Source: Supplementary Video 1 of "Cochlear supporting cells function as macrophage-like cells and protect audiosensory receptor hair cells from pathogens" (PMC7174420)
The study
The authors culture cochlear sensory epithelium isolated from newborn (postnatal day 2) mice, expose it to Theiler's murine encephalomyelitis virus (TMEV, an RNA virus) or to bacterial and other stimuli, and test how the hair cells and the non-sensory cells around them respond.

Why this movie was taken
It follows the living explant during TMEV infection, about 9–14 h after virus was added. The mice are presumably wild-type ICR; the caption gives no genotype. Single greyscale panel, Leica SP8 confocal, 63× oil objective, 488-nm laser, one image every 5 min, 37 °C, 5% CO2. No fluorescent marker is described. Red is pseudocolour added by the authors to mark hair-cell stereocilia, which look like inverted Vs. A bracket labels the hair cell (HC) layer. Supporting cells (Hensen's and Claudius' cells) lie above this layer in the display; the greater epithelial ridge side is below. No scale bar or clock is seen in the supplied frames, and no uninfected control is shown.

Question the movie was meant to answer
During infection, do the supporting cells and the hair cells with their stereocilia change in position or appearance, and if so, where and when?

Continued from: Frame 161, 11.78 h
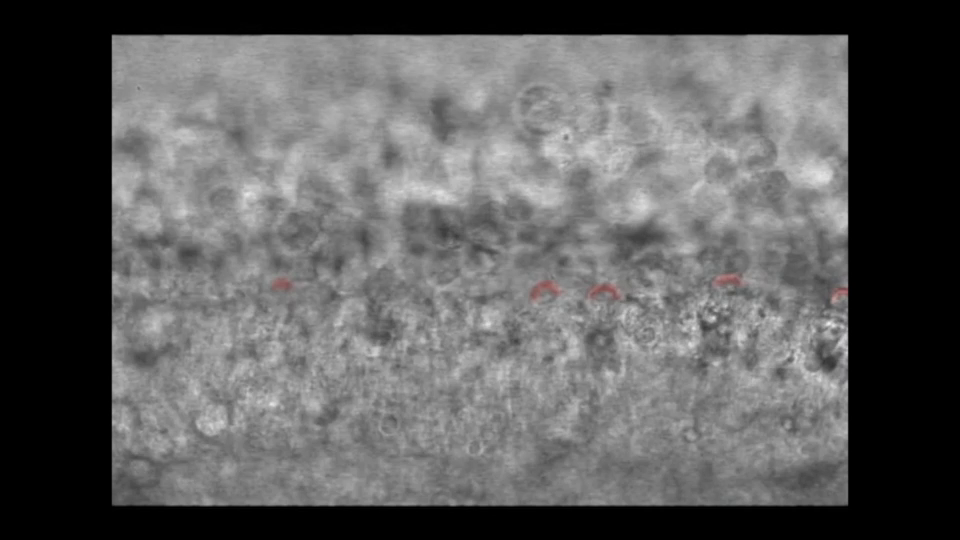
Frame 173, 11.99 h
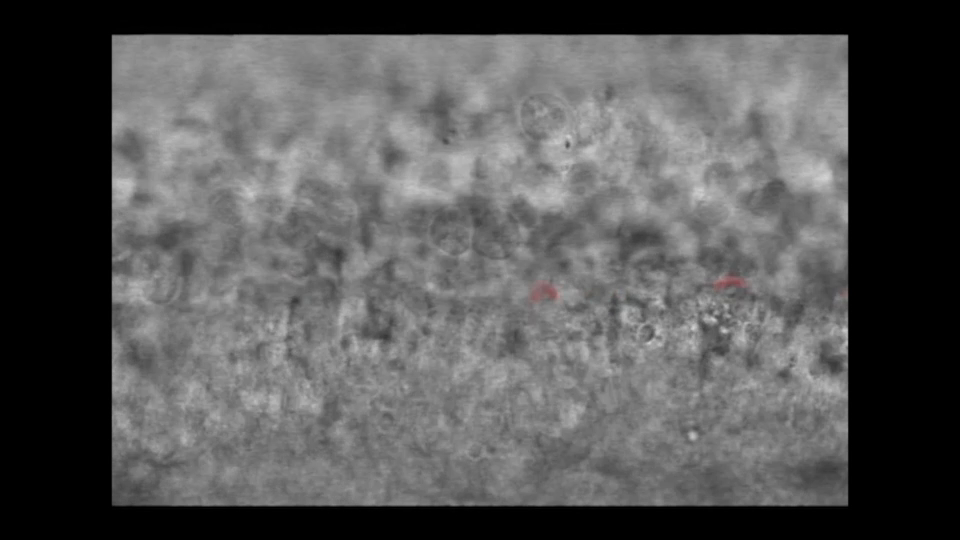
Three of the hair-cell bundles followed until now drop almost entirely out of the tracing, while the supporting cells beside them become more distinctly rounded. The isolated bundle shrinks and, with one of the central pair, is gone by 11.95 h; the bundle at the far end is a sliver by 11.99 h. The two that remain keep their places, so those hair cells stay anchored. The dark body beneath the lost central bundle also fades, which could mean a damaged hair cell, but a ring in the greater epithelial ridge disappears as nearby vesicle-like rings sharpen, so tilting through focus is equally possible.

Among the Hensen's and Claudius' cells, two large rounded outlines emerge within the dark border by 11.99 h, and pale curved edges reach the lateral hair-cell layer near the lost isolated bundle. This partly revives the case for local bulging over hair-cell apices, although no cell is seen crossing. Farther out, a granular rounded body persists with a clearer rim, without bursting.

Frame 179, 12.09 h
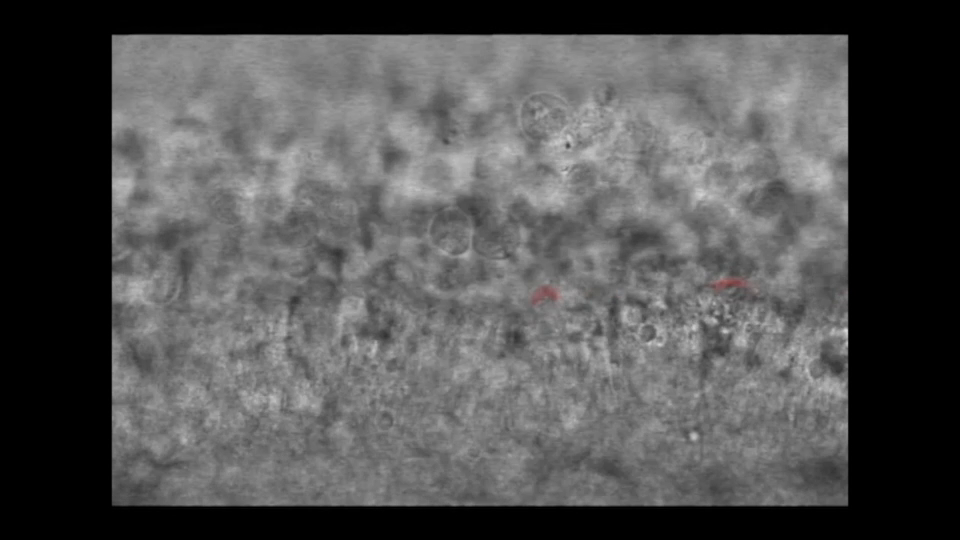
The Hensen's and Claudius' cells keep their rounded form without spreading further toward the hair cells. The two neighbouring rounded cells near the border gain crisp rims in a single step after 12.04 h, and the left-hand one's granular interior is clearer, but neither visibly grows or moves. They remain pressed side by side, so they are probably supporting cells that have rounded or bulged while still in place, rather than cells migrating inward. The pale edges by the lost isolated bundle do not advance, so the revived case for local bulging gains no support.

The two remaining traced bundles stay essentially in place, so their hair cells remain anchored; the slight change in their arcs and the loss of the far-end sliver may be redrawing. A dark spot beneath the row sharpens, as does a ring farther along, while one greater-epithelial-ridge ring fades and another sharpens. This again favours a small focal shift over new injury. The vesicle-like bodies persist, with no rupture or expulsion.

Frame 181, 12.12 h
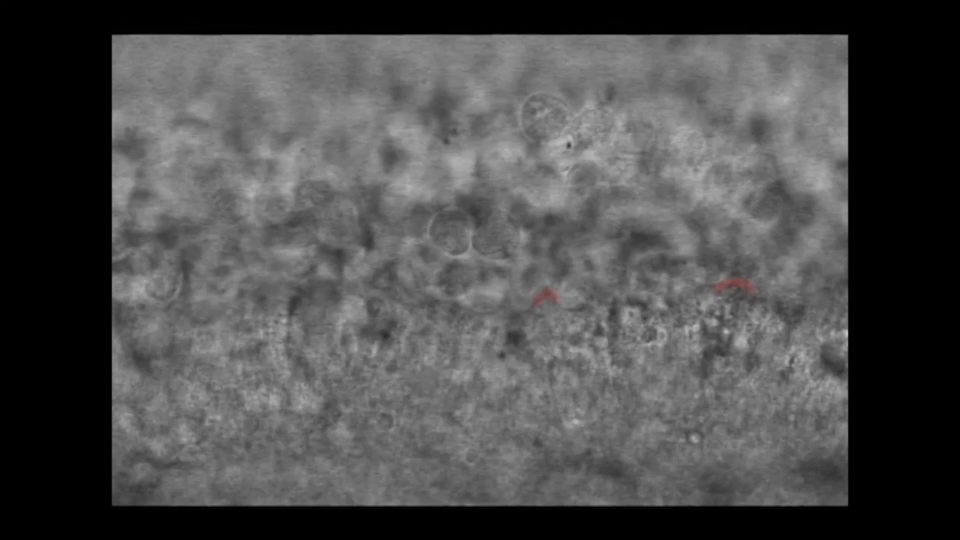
The hair cells stay anchored, and the organ of Corti changes only in one step after 12.11 h, consistent with a single new image. The two remaining traced bundles keep their places and still point toward the Hensen's and Claudius' cells. Their fuller arch and sharper chevron are probably redrawing, not stereocilia repair.

The paired rounded supporting cells keep their size and contact, though the granular interior of one fades. Between them and the central bundle, rounded profiles with pale curved edges become clearer, reaching the lateral hair-cell layer. Supporting-cell surfaces may be bulging over hair-cell apices there, but the pair itself does not advance and no cell crosses.

A vesicle-like ring beneath the row blurs into granular cytoplasm, while a bright point in the greater epithelial ridge opens into a small ring. These scattered opposite changes favour a focal shift over vesicle rupture or swelling, and weaken the bulging reading too.

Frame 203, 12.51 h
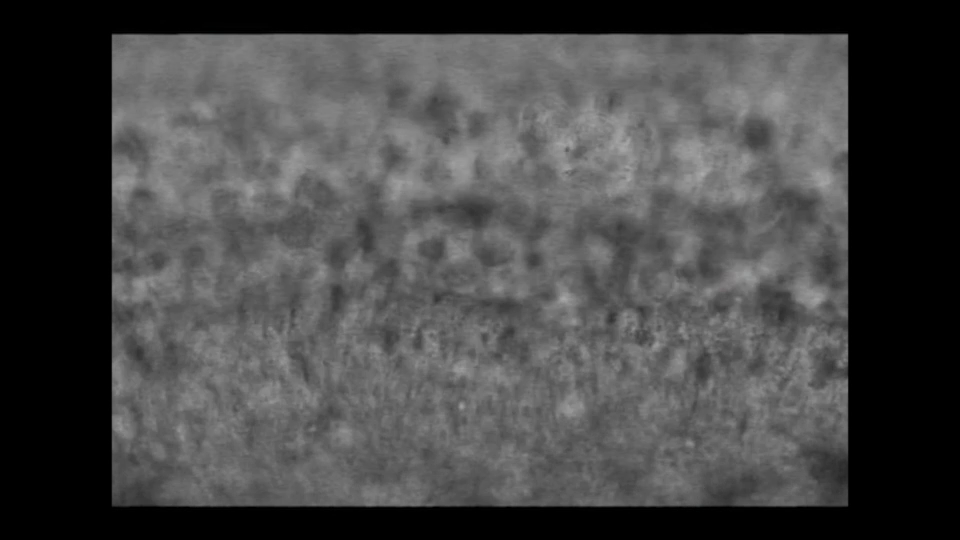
The last two traced hair-cell bundles disappear, one after the other, as pale profiles come to lie against each of them. The central chevron shrinks through 12.25 h, is a speck by about 12.30 h and then vanishes, while a pale patch beside it brightens from about 12.33 h. The farther arch fades in turn and is gone by 12.44 h, and a pale band is already drawing along its lateral edge at 12.33–12.40 h, before the trace is lost. Neither bundle is seen moving away. Supporting-cell surfaces bulging over the bundles could explain this contact, but no cell is followed across, and focus loss or disordered stereocilia remain possible. Loss of the tracing is not proof of stereocilia loss.

A dark line also emerges by about 12.30 h just medial to the vanishing chevron, less than half a bundle spacing away, perhaps a row of cell junctions. The paired rounded supporting cells reduce to their shared junction, then give way to dark-centred profiles slightly nearer the hair cells.

The granular bodies beneath the row soften, and the rounded body far out among the supporting cells loses its rim only by 12.51 h. Such staggered, widespread fading suggests progressive tissue drift or tilt through focus, probably alongside some real remodelling, over simultaneous lysis.

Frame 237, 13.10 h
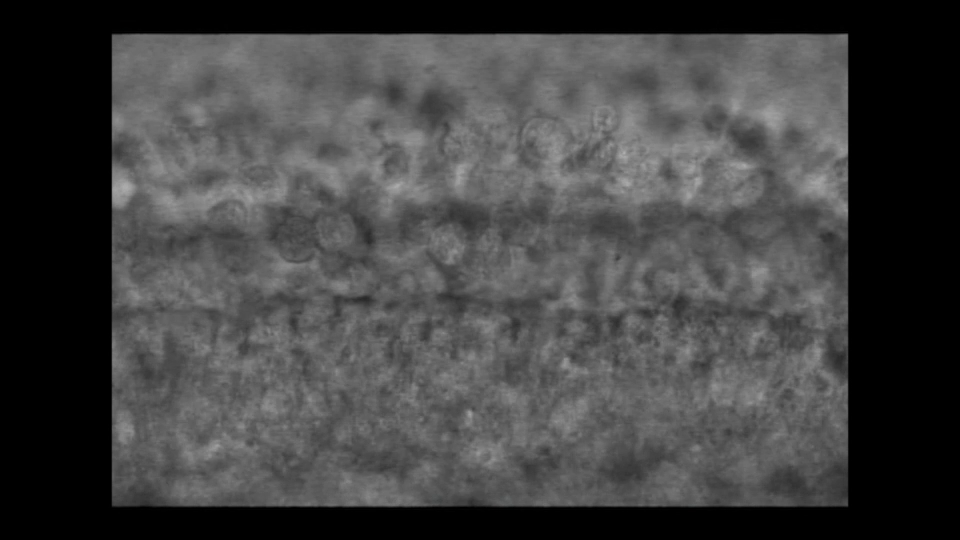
The supporting cells now stand out as a loose population of rounded, granular bodies, while the hair-cell bundles do not return. Beside the hair-cell layer, a pair of contacting round cells emerges faintly from 12.61 h, is distinct by 12.80 h and then holds its size and place. Nearby, the dark-centred profiles of 12.51 h give way in place to pale, granular cells, as expected if focus moves through the same bodies; that argues against their having advanced. Farther out among the Hensen's and Claudius' cells, other bodies gain rims by 12.91 h. Most have probably rounded or loosened through cytoskeletal change or stress, but no migration is visible.

A dark line sharpens continuously along the medial side of the hair-cell layer, probably a row of cell junctions, so this boundary remains intact. Focus has partly recovered here, yet no bundles are traced. That modestly favours covered or disordered stereocilia, though the bundles could lie at another depth. Granular bodies beneath the layer persist without visible expulsion.

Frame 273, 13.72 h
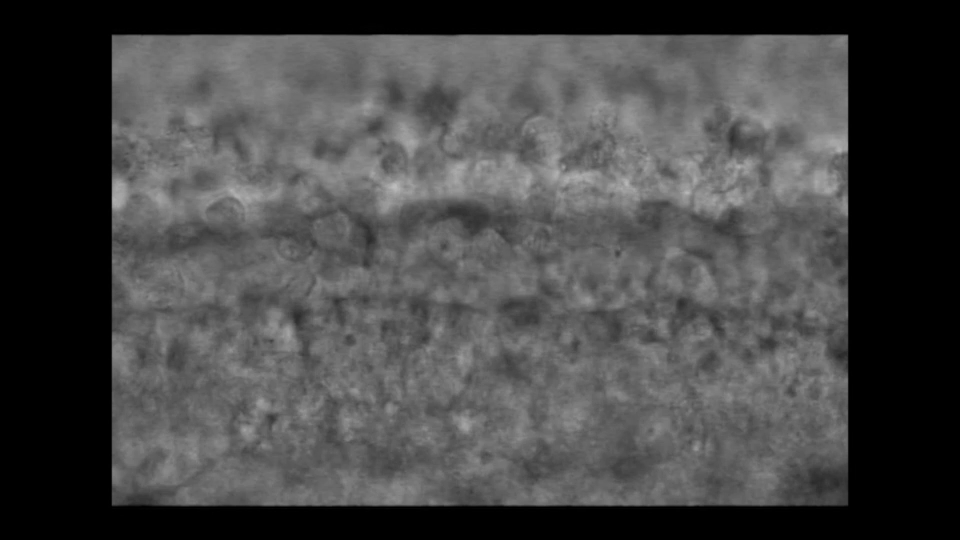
The supporting cells at the hair-cell border look more packed together than loosened, and no bundle returns. One of the contacting pair stays in place but turns from round to angular, as if pressed by neighbours. Its darker partner fades by 13.31 h, leaving a smaller granular body from about 13.41 h. The nearby granular cell also fades, and by 13.62 h a broad pale dome with a dark centre occupies its site beneath an arched border. Focus moving through stacked cells explains this replacement in place better than migration, although local bulging could contribute. The angular outline weakens my earlier suggestion that most of these cells had loosened.

The junction-like line medial to the hair cells stays sharp until 13.51 h, then thins and breaks up without shifting, so its loss does not establish a ruptured seal. Just medial to it, a bright patch appears at 13.41 h, then enlarges and extends toward the line; this may be a vesicle or stressed cell, but no extrusion is seen. Farther out, the granular supporting-cell bodies largely persist.

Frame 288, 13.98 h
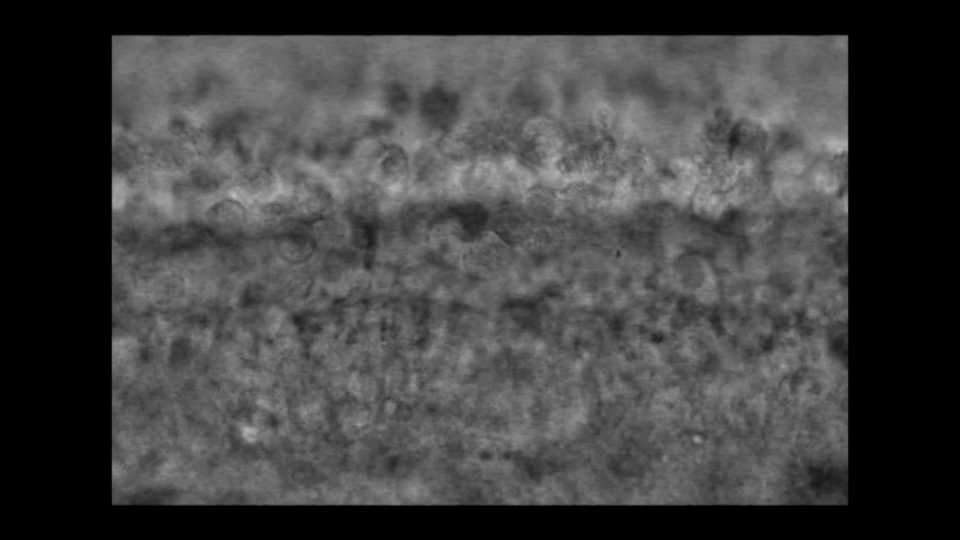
The supporting cells stay packed along the hair-cell border to the end of the movie, with no final advance. The angular cell keeps its place but loses its crisp edges from about 13.86 h, while the smaller granular body beside it gains a fuller, rounder rim by 13.98 h. Medial to the hair cells, the bright patch dims where it lies, so it shows no extrusion, and small dark spots and a bright granule appear in the greater epithelial ridge. Such opposite changes at fixed sites again suit a shift of focus better than cells rounding, bursting or migrating together. The arched border flattens into a compact dark wedge, so the pale dome was probably not a lasting bulge.

Parts of the junction-like line darken again, which supports an intact medial boundary. No bundle tracing returns. Over these 5 h, the supporting cells become more rounded and granular and the bundles disappear from view, but without an uninfected control neither migration, stereocilia loss nor a viral cause is established.

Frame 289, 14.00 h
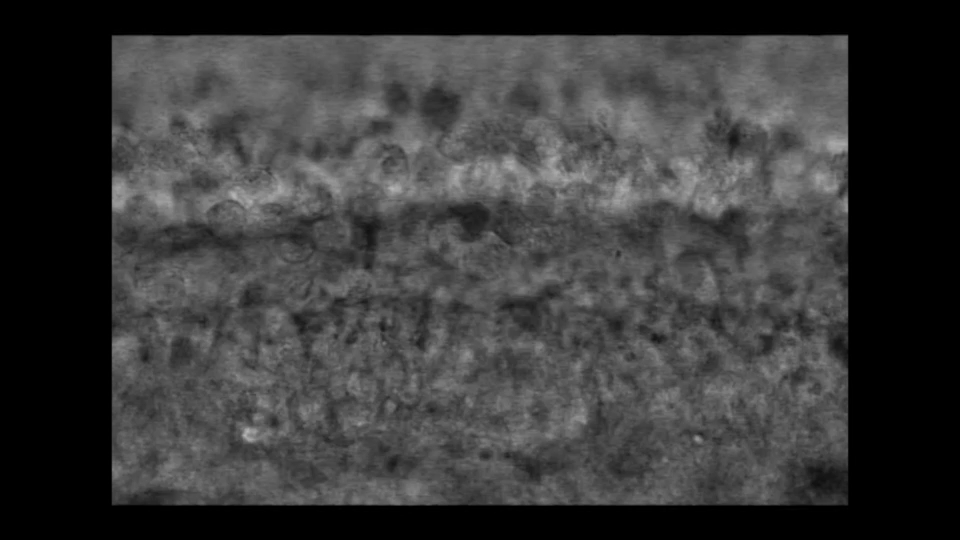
The organ of Corti holds its arrangement over this last minute or so, less than one imaging interval, and the supporting cells make no late advance toward the hair cells. Their dark border and its compact wedge stay in place. The smaller granular body beside the angular cell loses part of the rim it gained at 13.98 h, so that fuller outline was probably focal rather than a cell rounding up. Farther out among the Hensen's and Claudius' cells, one rounded body loses its outline as its granular neighbour gains one, neither moving. Such opposite changes at fixed sites again favour a small focal shift over lysis or swelling.

A large pale, rounded profile in the hair-cell layer keeps its size and position, so any stressed cell there is not visibly being expelled. The junction-like line medial to the hair cells persists in parts, and no bundle tracing returns. The fate of the stereocilia therefore remains open as the movie ends.

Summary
In the newborn organ of Corti, supporting cells anchor hair cells, whose oriented stereocilia bundles detect deflection. At 9.00 h the bundles form a nearly continuous row. A rounded body at its edge pales and is gone by 9.90 h, beside a pale disc that is itself gone by 9.97 h. By 10.35 h the row persists, with vesicle-like granules and a flask-shaped body beneath it, which pales after 10.75 h. The Hensen's and Claudius' border slides slowly medially from about 9.6 h and breaks into lobes after 11.26 h. Traced bundles fall to five by about 11.6 h, two by about 12.0 h and none by 12.44 h, the last two with pale profiles against them. Supporting cells meanwhile look rounded and granular, notably as a contacting pair near 12.1 h, and at 14.00 h they still lie along the border.

I called the hair cells anchored from step to step, but the bundles also shift medially. By about 11.8 h the border has moved by roughly one bundle spacing or more where it can be followed. In its farther half the gap between border and bundles narrows from about two spacings to one and a half; nearer the middle it does not narrow while bundles remain to measure against.

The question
This movie answers partly. Supporting cells change appearance: blurred contrast at 9.00 h gives way to distinct rounded, granular profiles at 11.71, 12.12 and 14.00 h. Hair-cell bundles disappear from the tracing, mainly between 10.94 and 12.44 h, without visible reorientation.

Supporting cells also shift toward the hair cells. Their border moves further than the bundles in places and further than most of the greater epithelial ridge, so uniform drift does not explain all of it. Tissue tilt or bulging could supply the rest, and no cell is followed across, so migration of individual cells is not shown. Pale profiles beside the last bundles fit covering or contact. Focus changes, manual tracing and no uninfected control leave stereocilia loss and viral causation unresolved. In later work on such explants, hair-cell death began around 16 h although very few hair cells were infected (PMC8629241).

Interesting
First, granules and vesicle-like rings gather beneath the bundles, clearest at 10.35 h. They could be vacuoles in stressed hair cells or neighbouring supporting cells. I am fairly sure the structures exist, but unsure which cells hold them. Live membrane and lysosome dyes with a hair-cell reporter, then staining for viral RNA, in infected and mock-treated explants, would test this.

Second, the border closes on the bundles unevenly along the row. Supporting cells may be spreading, or the tissue tilting. Confidence is good that the border shifts, low on the cause. Z-stacks with a supporting-cell membrane reporter, in infected and mock-treated explants, would separate these, and myosin inhibition could test contractility.

Third, the rounded body leaves as a larger pale disc comes and goes beside it. They may be a detached dying cell and a bleb. Confidence is low, because focus could hide either. Faster volumetric imaging with a cell-death dye and a hair-cell reporter would distinguish these.

